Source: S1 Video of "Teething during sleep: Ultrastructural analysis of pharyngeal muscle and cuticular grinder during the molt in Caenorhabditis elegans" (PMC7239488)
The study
The authors use light and electron microscopy to examine the grinder, an extracellular toothed structure in the terminal bulb of the pharynx that breaks up bacteria, and the muscle cells beneath it, around the L4-to-adult molt (lethargus, when pharyngeal pumping stops).

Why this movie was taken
To choose time points for electron microscopy. A living wild-type (N2) L4 hermaphrodite whose pumping had slowed but not stopped was held with microbeads, without anaesthetic, and filmed by DIC with a 100x oil objective. Single panel, no fluorescent marker; contrast is optical. The terminal bulb is in view with the grinder near its centre; anterior appears to be to the right, as in the paper's matching figure. Red and blue arrowheads are added overlays that the caption does not explain. The printed clock runs from 00:00:00:00 to 00:41:55:03 (probably h:min:s:frame), though the caption says 140 min; the reason is unclear. About 14 s per frame by the clock. No scale bar.

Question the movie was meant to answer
Does the appearance or position of the grinder change during this period, and if so when and how?

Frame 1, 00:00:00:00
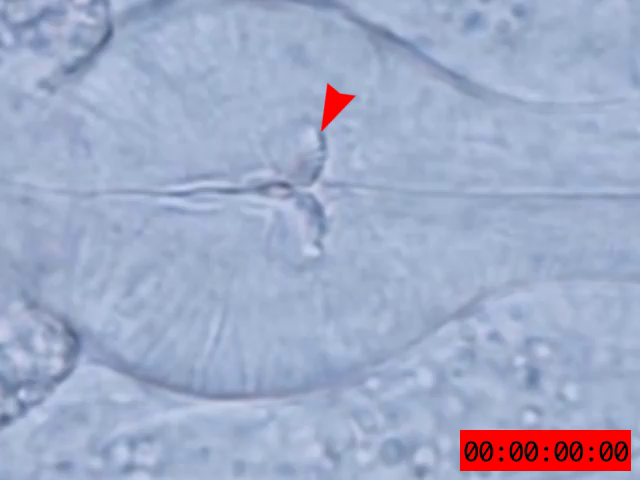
The terminal bulb is a muscular mill at the back of the pharynx, and here it still carries an intact grinder, presumably the L4 one. From other work, the pm6 and pm7 muscle cells secrete the grinder's toothed cuticle from their apical, lumen-facing surfaces. Their myofilaments run radially from that surface to the basal membrane around the bulb. When they contract, the filaments shorten, pull the lumen lining outward and rotate the teeth, breaking bacteria before they pass through the valve to the intestine.

The fine radial striations, clearest in the posterior half of the bulb, fit this filament arrangement. The granular intestinal cells flank the bulb's posterior end, and the lumen runs as a thin, apparently closed line from the isthmus to the grinder. The grinder's refractile plates meet at the midline, with sharp, ridged edges (arrowhead), so the old teeth look seated against their muscle.

The closed lumen suggests relaxed muscle, but one frame cannot distinguish a pause between pumps from the arrest of lethargus. At the molt this worm must replace a rigid structure attached to its own contractile cells. The movie asks whether and when the old grinder changes or leaves its place; DIC alone may not resolve new cuticle forming beneath it.

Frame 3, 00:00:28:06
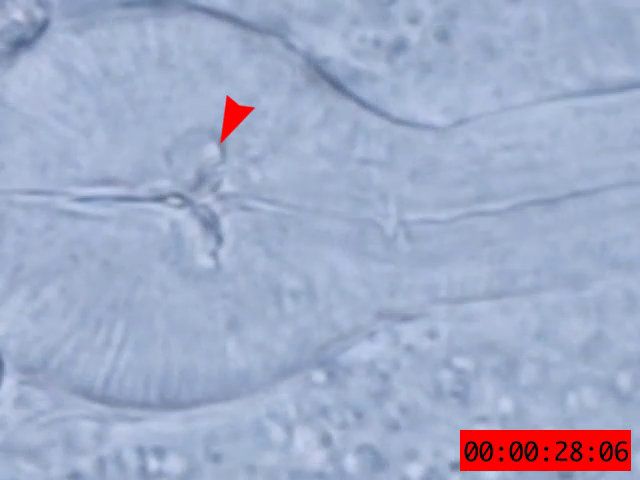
The worm is still moving, and it shifts the whole pharynx within its body or tilts it with the head. For the first 14 s almost nothing changes. By 28 s the bulb has moved posteriorly in view and the isthmus has bent to one side, probably because the body-wall muscles flexed the worm against the microbeads.

The grinder travelled with the bulb and kept its place on the midline, so the old teeth still seem anchored to their muscle. One plate now looks blurrier, with a rounded outline behind it, while its partner is little changed. A tilt or focus shift explains this better than loosening within 14 s.

Where the isthmus joins the bulb, the lumen is now kinked around a small transverse feature. This is probably a fold in the lumen cuticle, or the pm5–pm6 boundary brought into focus. The lumen stays narrow, so no pump was caught, but pumps last only a fraction of a second and could fall between frames.

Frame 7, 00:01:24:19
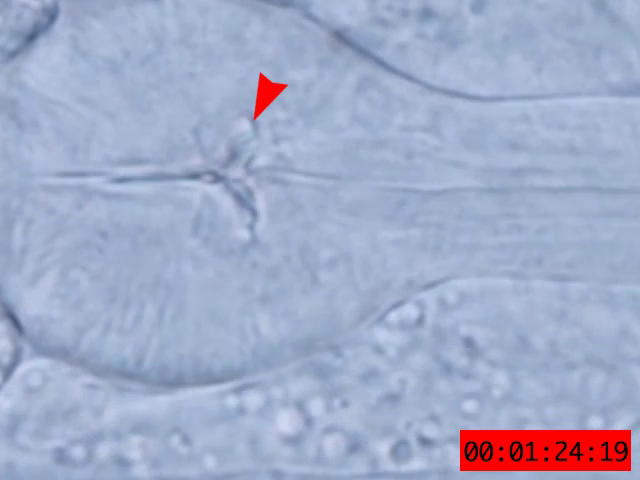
The pharynx flexes and then recovers as the worm bends, while its grinder stays in place. The isthmus tilts further from the bulb's axis until about 70 s, then lies straight by 84 s as the bulb returns anteriorly. Body-wall muscle probably drives this, so the animal is not yet fully quiescent.

At the isthmus–bulb junction, the transverse feature becomes a U-shaped kink during the bend and is gone once the lumen is straight. This favours a temporary buckle in the flexible lumen cuticle over a fixed pm5–pm6 boundary, although a focus change could contribute.

The grinder plates keep their shape and midline seat throughout, which argues against loosening at this stage. Faint oblique lines now lie just posterior to the plates on both sides of the lumen. They may be deeper plate edges or the pm6–pm7 boundary brought into focus; DIC cannot identify them as new cuticle. The lumen stays narrow in every frame, so no pump was captured.

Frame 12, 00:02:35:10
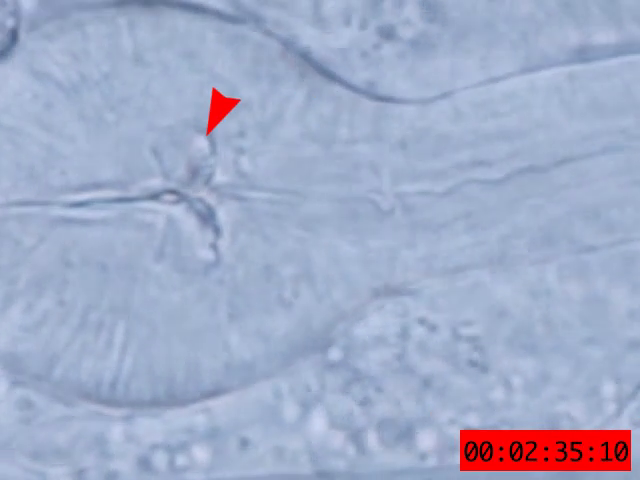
The worm flexes again and the grinder rides along without loosening. After a last small forward shift at 1:38, the bulb holds nearly still for about 40 s while the isthmus slowly tilts; then, within one 14 s step, the bulb shifts posteriorly and the isthmus bends more sharply. Occasional movement separated by quieter stretches fits an animal near lethargus but not yet immobile.

In this bend the isthmus lumen turns wavy, as a flexible cuticle-lined tube would if the isthmus were shortened along its length. The transverse kink returns at the isthmus–bulb junction. Its recurrence there refines my earlier either-or: the lumen probably buckles at a preferred hinge, perhaps near the pm5–pm6 boundary.

The plates still meet at the midline with similar outlines. The oblique lines behind them persist as the focus drifts, so they are probably real structures, though not identifiable as new cuticle. The radial striations sharpen before the shift, more likely from focus than from contraction, since the lumen never opens widely.

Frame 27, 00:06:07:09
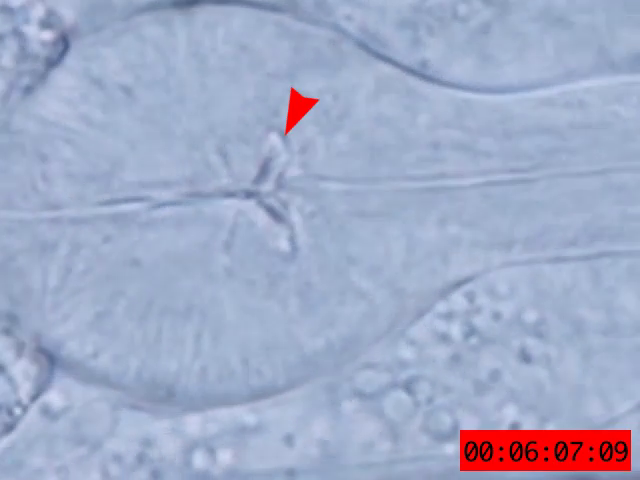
The worm goes through two more rounds of flexing, including the strongest retraction so far, and its grinder stays seated throughout. The isthmus bends most sharply at about 3:17, and by 3:31 the bulb has been drawn about half its own width behind where it sits at 6:07. The isthmus nearly straightens by 3:46–4:14, bends again by 4:56, then straightens by 6:07 as the bulb returns anteriorly and intestinal cells reappear behind it. Body-wall muscle is probably still active, so the animal has not reached sustained quiescence.

At the sharpest bend, the basal outline of the pharynx creases on the concave side beside the lumen kink. Both soften as the isthmus straightens, which supports a mechanical hinge at the isthmus–bulb junction: muscle and lumen lining fold together there and recover elastically.

The grinder plates keep their midline seat, and the plate that looked blurred is crisp again, favouring focus or tilt over loosening. The oblique lines behind the plates travel with them, so they probably belong to the bulb, though their identity remains open. The lumen stays narrow, and no pump was captured.

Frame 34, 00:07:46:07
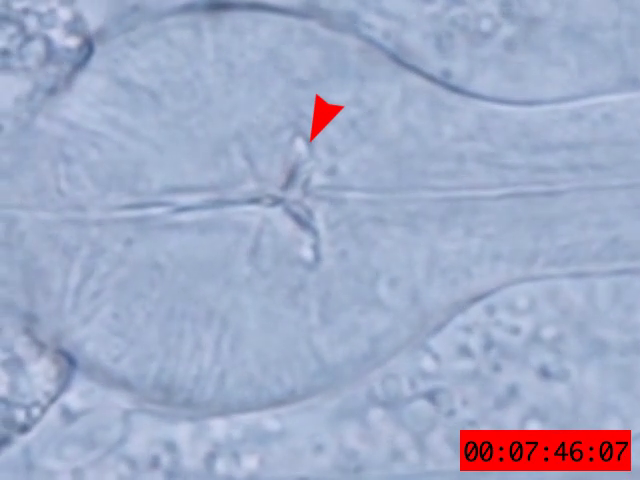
The worm has become calmer: for about 100 s the isthmus stays nearly straight, the longest stretch so far without a sharp bend. The bulb still slips posteriorly at 6:49, by about a tenth of its width, has mostly recovered by 7:04, and lies further anterior by 7:46, so body-wall muscle is probably still making small adjustments. This could be the approach to quiescence or just a longer pause between bouts of movement.

The isthmus lumen ripples slightly while the bulb sits more posteriorly and smooths as it returns, without the strong kink at the isthmus–bulb junction. This fits the earlier idea that the lumen cuticle is flexible and buckles when the isthmus is shortened.

The grinder plates move with the bulb and remain joined at the midline, with no lasting separation from the muscle. Their edges sharpen and soften reversibly, more like focus or tilt than cuticle remodelling. The lumen never opens widely, so pumping remains uncaptured rather than shown to have stopped.

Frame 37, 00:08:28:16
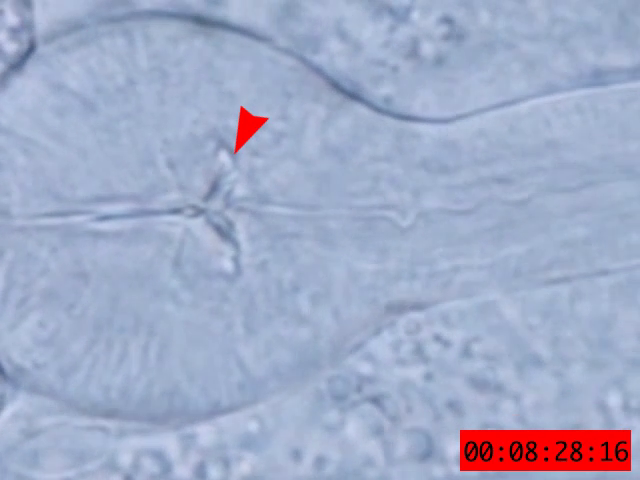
The worm's calm spell was a pause between movements, not the start of lasting quiescence. The pharynx stays almost still until 8:14, then within one 14 s step the bulb moves posteriorly and the isthmus tilts. Its lumen buckles into a small V at the isthmus–bulb junction and ripples further forward, beside a short crease in the basal outline. The buckle's return at the same place again supports a preferred hinge.

A pull from the intestine would be expected to stretch the isthmus lumen straight. Slack appearing as the bulb moves back instead suggests compression from the front, probably because body-wall muscles shorten or retract the head. The anterior pharynx is out of view, so this remains a guess.

The grinder plates and the oblique lines behind them travel with the bulb, keeping their shape and midline seat. The old teeth therefore show no loosening through another abrupt displacement. The lumen stays narrow, with no pump captured.

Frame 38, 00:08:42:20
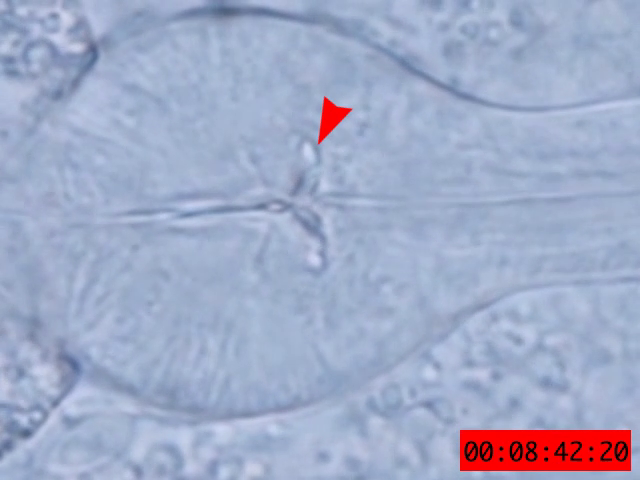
The pharynx is drawn forward again within one 14 s step, undoing the previous retraction. As the bulb moves anteriorly, the isthmus straightens, the V-shaped buckle at its junction with the bulb disappears, and the lumen ripples flatten into a thin line. A push from the intestine should have compressed the isthmus further. Its straightening instead suggests a pull from the front, probably as the head extends again, perhaps helped by elastic recoil of the lumen cuticle.

The intestinal cells come forward with the bulb's posterior end, as expected for tissues joined through the pharyngeal–intestinal valve. Striations now visible near that end fan outward, consistent with radial myofilaments in the posterior muscle; they came into view with the shift and do not indicate contraction.

The grinder plates and the oblique lines behind them keep their arrangement, so the old teeth still appear anchored. The worm is not yet quiescent, and no pump was captured.

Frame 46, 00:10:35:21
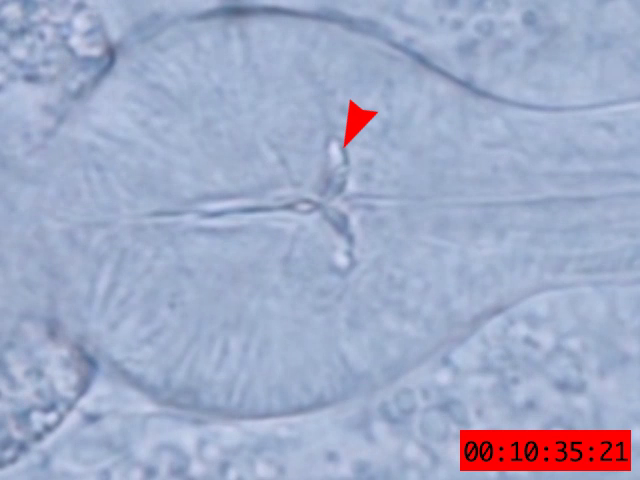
The worm has entered another calm spell: for nearly two minutes the isthmus stays straight, and its lumen forms neither the V-shaped buckle nor the ripples seen during retraction. The bulb creeps forward, mostly before 9:25, then holds nearly still. The intestinal cells follow, so the tissues probably move together as the head finishes extending or the body settles against the microbeads. An earlier lull of similar length ended abruptly, so this does not yet establish quiescence.

With less bending to disturb it, the grinder gives a cleaner test of attachment. Its plates keep their spacing and still converge at the midline, beside a small oval profile of the lumen that hardly changes, so the old cuticle shows no sign of separating. The plate that looks fuller now probably does so through focus. The radial striations in the posterior bulb persist without the lumen widening, as expected of resting muscle whose myofilaments remain ordered, although brief pumps could fall between frames.

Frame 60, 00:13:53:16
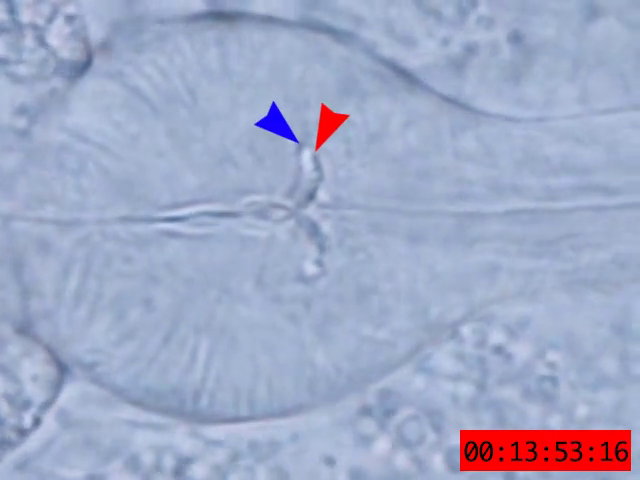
The grinder may be starting its replacement: the plate that had a single main body now has a second, fainter contour along its posterior, muscle-facing side, marked by the added arrowhead from 13:25. From electron microscopy of this molt, pharyngeal muscle turns secretory and lays down adult grinder material basally, beneath the dissolving L4 grinder. The second contour lies on the expected side, so it could be new cuticle or a widening gap between old cuticle and muscle.

The evidence is still weak. The plates barely change until 12:43, and the contour becomes clear as the bulb slips slightly posteriorly and focus changes, sharpening the lumen just behind the grinder. The earlier oblique lines fade at the same time, so this contour, close against the plate, is probably a different structure.

The old plates still meet at the midline. Radial striations persist across the bulb, so any sarcomere disassembly is too small or local to see here. The isthmus stays straight, extending the calm, with no pump captured.

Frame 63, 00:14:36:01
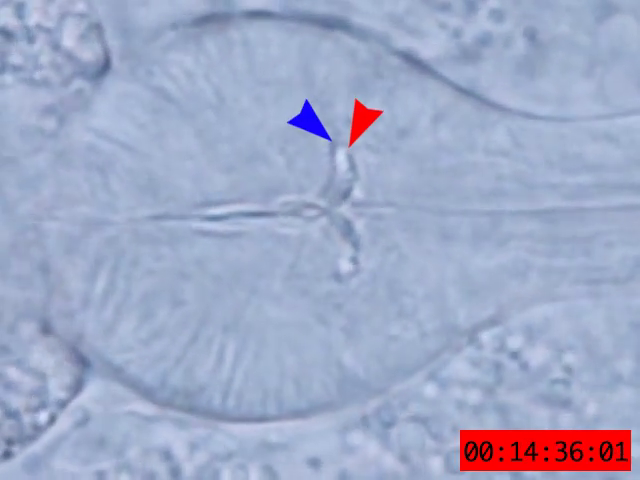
The second contour behind the grinder plate outlasts the conditions in which it appeared, which makes a real layer or cleft more likely than a passing focus effect. It became clear while the bulb slipped posteriorly. Now the bulb drifts forward again, fastest in the first 14 s, yet the contour stays close against the plate's posterior side, perhaps slightly more distinct by 14:36. The two added arrowheads track the plate and this contour separately, so the authors probably regard them as distinct structures.

The contour could be new adult cuticle or the edge of a gap between the old plate and its muscle; DIC cannot decide. No matching contour is clear on the partner plate, perhaps because it lies at a different angle. The plates still meet at the midline, so the old teeth have not been shed.

The isthmus stays straight and the intestinal cells follow the bulb, as in earlier gentle drifts. Radial striations persist, and no pump was captured.

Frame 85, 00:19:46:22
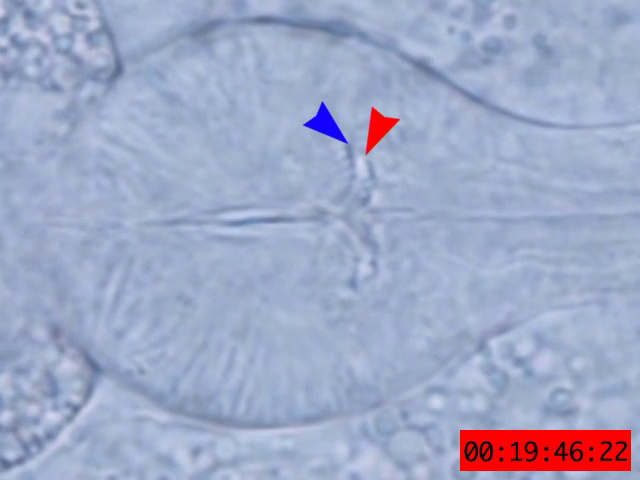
The grinder keeps its two-layered look, as expected if the old plate is separating from the muscle surface where its replacement forms. The first plate's posterior contour persists through five minutes of slow forward drift, and by 19:46 its muscle-facing side carries a fine comb of ridges, perhaps early tooth relief or ordered muscle attachments. A fainter second edge now borders the partner plate's posterior side too. A similar change on both plates favours a process around the grinder over a quirk of one plate's angle, though focus also shifts: the oval lumen profile just behind the teeth fades. The outer tips of the two layers are hardly farther apart than at 14:36, so the layers have become more distinct without clearly spreading.

The plates' outlines have become thinner and more broken, perhaps through early dissolution of old cuticle, but they have not been shed. The radial myofilament striations persist. A small granular patch appears in the posterior muscle from about 17:11; it could be secretory organelles or merely a deeper structure coming into focus.

The isthmus has stayed straight since 8:42, now much longer than the earlier lulls, so the worm is probably approaching quiescence. No pump was captured.

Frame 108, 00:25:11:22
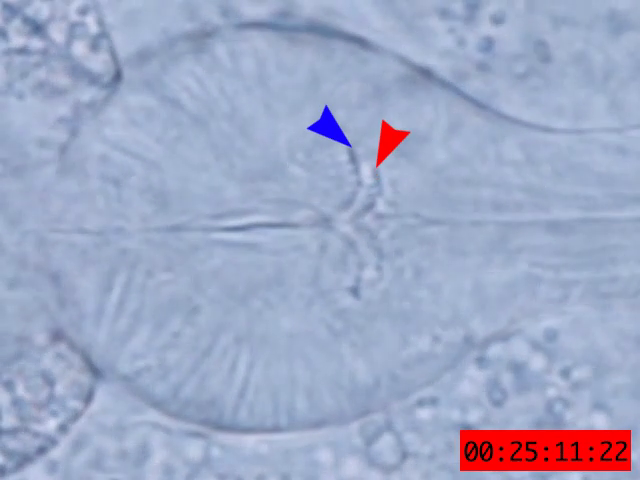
The old grinder layer is probably being carried forward off the muscle while a basal layer stays near the muscle surface. Between 19:46 and 22:36 the gap between the outer tips of the two layers widens in steps, and at 25:11 it is still about 40% wider. Over the same interval the old layer advances more than the landmarks of the posterior bulb, while the basal layer nearly keeps pace with them. Earlier time-lapse of this molt likewise saw the L4 grinder move anteriorly, followed by the adult grinder forming posterior to it (PMC4232772). Both halves now show roughly parallel edges, like nested chevrons, and the posterior contour is a continuous line curving to the midline. From the paper's electron microscopy, a visible apical layer separates the dissolving larval grinder from newly deposited adult material; DIC alone cannot tell new cuticle from a cleft.

The bulb slips briefly posteriorly at 20:29 and 22:36 and focus softens at 23:47, but the layers remain separate afterwards, so their gap isn't merely focus. The sharper outlines weaken my suggestion that brokenness at 19:46 meant dissolution. The posterior granular patch is fainter but traceable, so focus probably explains much of its change.

The isthmus stays straight through these small shifts, and radial striations persist. The old layer has not been shed, and no pump was captured.

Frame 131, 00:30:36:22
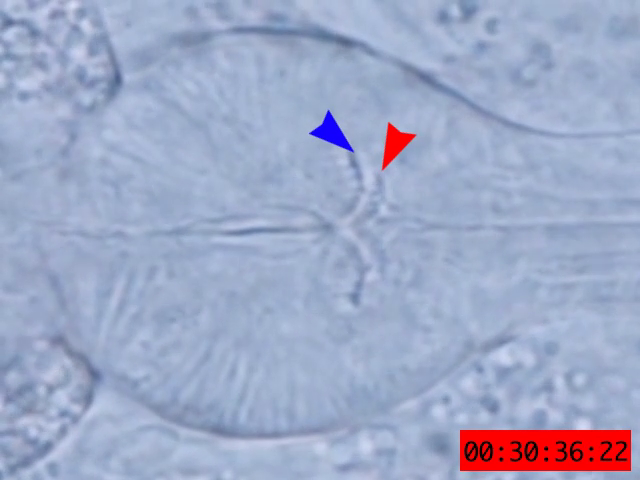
The balance between the grinder's two layers is probably shifting from the old, lumen-side layer toward the one at the muscle surface. Over these five minutes the anterior layer grows fainter and more broken, most clearly on the partner side, where the nested pair of edges at 25:11 now reads mainly as one curved posterior edge. That posterior layer stays continuous on both halves and converges at the midline. This would fit early dissolution of the larval cuticle above a newly forming adult grinder. However, the anterior layer dims most around 27:47, when the whole bulb softens, and partly recovers, so focus accounts for some of the loss. Remnants persist, and nothing has been shed; the gap between the layers stays about as wide as at 25:11.

The muscle still shows ordered radial striations around much of the bulb. Granular texture persists faintly between them in the posterior muscle, but it remains too focus-dependent to call secretory organelles.

The isthmus has stayed straight through only gentle drifts, each small relative to the bulb, strengthening the case for quiescence; no pump was captured.

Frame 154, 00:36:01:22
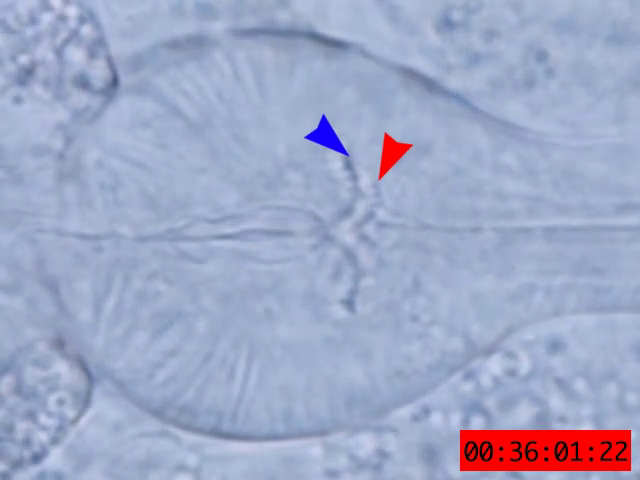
The old grinder probably continues to break down or lose contact with its replacement while the muscle-facing layer becomes the main structure. The anterior layer shrinks to short fragments near the midline, and its added arrowhead moves midlineward relative to its partner. The posterior layer remains traceable on both halves and ends the interval darker and more jagged. Dissolving larval cuticle above maturing adult teeth would explain this, but the last minute also brings a focus or tilt change that sharpens the opposite isthmus edge, so the final step is uncertain.

The contours flanking the lumen behind the grinder are now wavier and longer, and the one on the arrowhead side arcs to the grinder's apex. They are not new: fainter lines flanked the lumen from the start, and that arc was already traceable by about 24 min. Lining cuticle may be lifting from the muscle, or another focal level has come into view.

A cluster of small granules is distinct in the posterior muscle from about 33:26, and others appear from 31:33 in the anterior bulb near its basal surface. They could be secretory organelles of muscle or pharyngeal gland cells. Ordered striations persist, the isthmus stays straight and no pump was captured.

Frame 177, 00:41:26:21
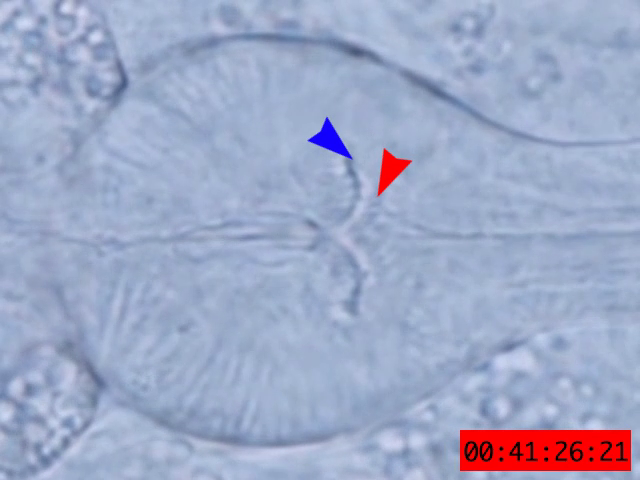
The old grinder has faded further, leaving the muscle-facing layer as the main toothed surface in view. Its lumen-side fragments fade gradually and by 41:26 are only a faint haze near the midline, where the arrowhead has followed them inward. The basal layer meanwhile reads as a smooth, continuous curve on both halves, so its jagged look at 36:01 was probably focus or overlapping old cuticle rather than a lasting change.

The fading does not show that the old teeth dissolve completely where they sit. Late in this molt, tagged cuticle protein still marks both a smaller anterior and a larger posterior grinder (PMC4232772). In the paper's companion movie of resumed pumping, crumpled solid pieces appear in the front of the gut, and its caption says the L4 pharyngeal cuticle and grinder are being swallowed. Part of the old grinder probably dissolves here, while the rest may lie loose in the lumen or out of focus.

Small granules remain among the posterior myofilaments. They shift in detail but persist, so they could be secretory organelles. Ordered striations remain, so the muscle has not visibly dismantled its sarcomeres wholesale. The contours flanking the lumen behind the grinder also persist, which fits lining cuticle lifting from muscle. The isthmus stays straight, and no pump was captured.

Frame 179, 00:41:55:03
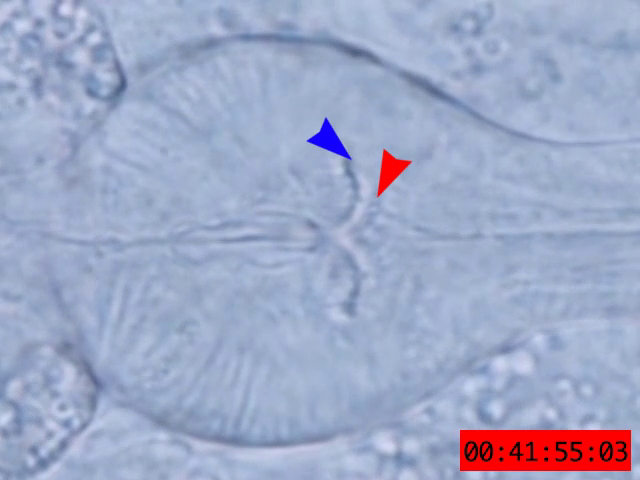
The grinder holds its new arrangement over these last 28 s: the muscle-facing layer still curves across both halves and meets at the midline, with a faint granular haze on its lumen side. That haze is probably residual old cuticle, so the replacement is advanced but not shown to be complete. The bulb, isthmus and neighbouring cells shift only slightly, and the muscle keeps its radial striations, consistent with a resting, quiescent pharynx. No frame of the movie shows the wide lumen of a pump. In the paper's companion movie of resumed pumping, the lumen is open in about a fifth of the sampled frames, so pumping here was at most rare.

Across the movie, the grinder changed in both appearance and place. A basal contour emerged around 13 min, a second layer became clear on both halves by 25 min, and the lumen-side layer then faded. Meanwhile the old layer advanced by roughly 6–8% of the bulb's width relative to the posterior bulb, while the basal layer ended close to the old teeth's former site. This favours new teeth forming behind old ones that are displaced forward and partly broken down, although DIC cannot prove either and tilt affects the distance. These times follow the printed clock; if the caption's 140 min is right, each step was over three times slower.

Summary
The terminal bulb is a muscular mill. From other work, its pm6 and pm7 muscle cells turn secretory at the molt to build a larger set of cuticular teeth (PMC9629831), and their radial myofilaments pull on the lumen lining to rotate them. From 0:00 to 8:42 the worm still flexed: the bulb shifted by about 9% of its width per 14 s step on average, at most to about half a width, and the isthmus lumen buckled at its junction with the bulb, while the grinder rode along as one pair of plates. After 8:42 the isthmus stayed straight and the average step fell to under 1%, suggesting quiescence. No frame shows a pump. In the companion movie of resumed pumping the lumen is open in about a fifth of the sampled frames, so pumping here was at most rare.

By 13:25–13:53 a second contour appeared on the muscle-facing side of one plate, with a fainter one on its partner by 19:46. By 25:11 the old layer had moved forward and both halves formed nested chevrons. The lumen-side layer then faded to a haze by 41:26–41:55, leaving a continuous muscle-facing layer. New teeth probably formed behind old ones that were displaced and partly broken down. If the caption's 140 min is right, these intervals were over three times longer.

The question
Largely answered. The grinder's appearance clearly changes: single plates (0:00, 6:07, 10:35) become two layers (first contour by 13:25, clear by 25:11), then mainly one muscle-facing layer (41:55).

Position also changes. Relative to landmarks in the posterior bulb, the old layer moves forward by about 6% of the bulb's width between 10:35 and 25:11, and about 8% by 30:36. The gap between the layers widens mostly at 20:01–22:36. The muscle-facing layer ends close to the plates' former place. Tilt and stretching of the bulb make these distances approximate, but earlier time-lapse also saw the L4 grinder move anteriorly, followed by the adult grinder forming behind it (PMC4232772). DIC cannot identify new cuticle, prove dissolution, or show the molt completed. Complete dissolution in place is unlikely: tagged cuticle protein marks both grinders late in the molt (PMC4232772), and the companion movie's caption says the L4 pharyngeal cuticle and grinder are swallowed once pumping resumes.

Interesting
1. The last sharp isthmus bend reversed at 8:42, about five minutes before the second contour appeared by the printed clock. Stillness may precede grinder separation, or merely make it easier to see. Low confidence from one worm. Test by filming many worms with focal stacks, and worms kept active during lethargus.

2. Contours flanking the lumen behind the grinder are faint from the start; one arcs to the grinder's apex by about 24 min, and they grow longer and wavier by 36:01. The lumen lining may be separating along with the teeth, as it must do before it is swallowed. Low to moderate confidence, since focus drifts. Test with a tagged pharyngeal cuticle protein and timed electron microscopy.

3. Radial striations persist while the grinder changes, although pm6 and pm7 are reported to become secretory (PMC9629831). The muscle may keep much of its contractile apparatus during secretion, allowing a quick return to feeding. Moderate confidence at this resolution; local disassembly near the teeth could be missed. Test with tagged pharyngeal myosin or polarized light, together with a secretory vesicle marker, which could also identify the posterior granules that come and go from about 17 min and are distinct from 33:26.

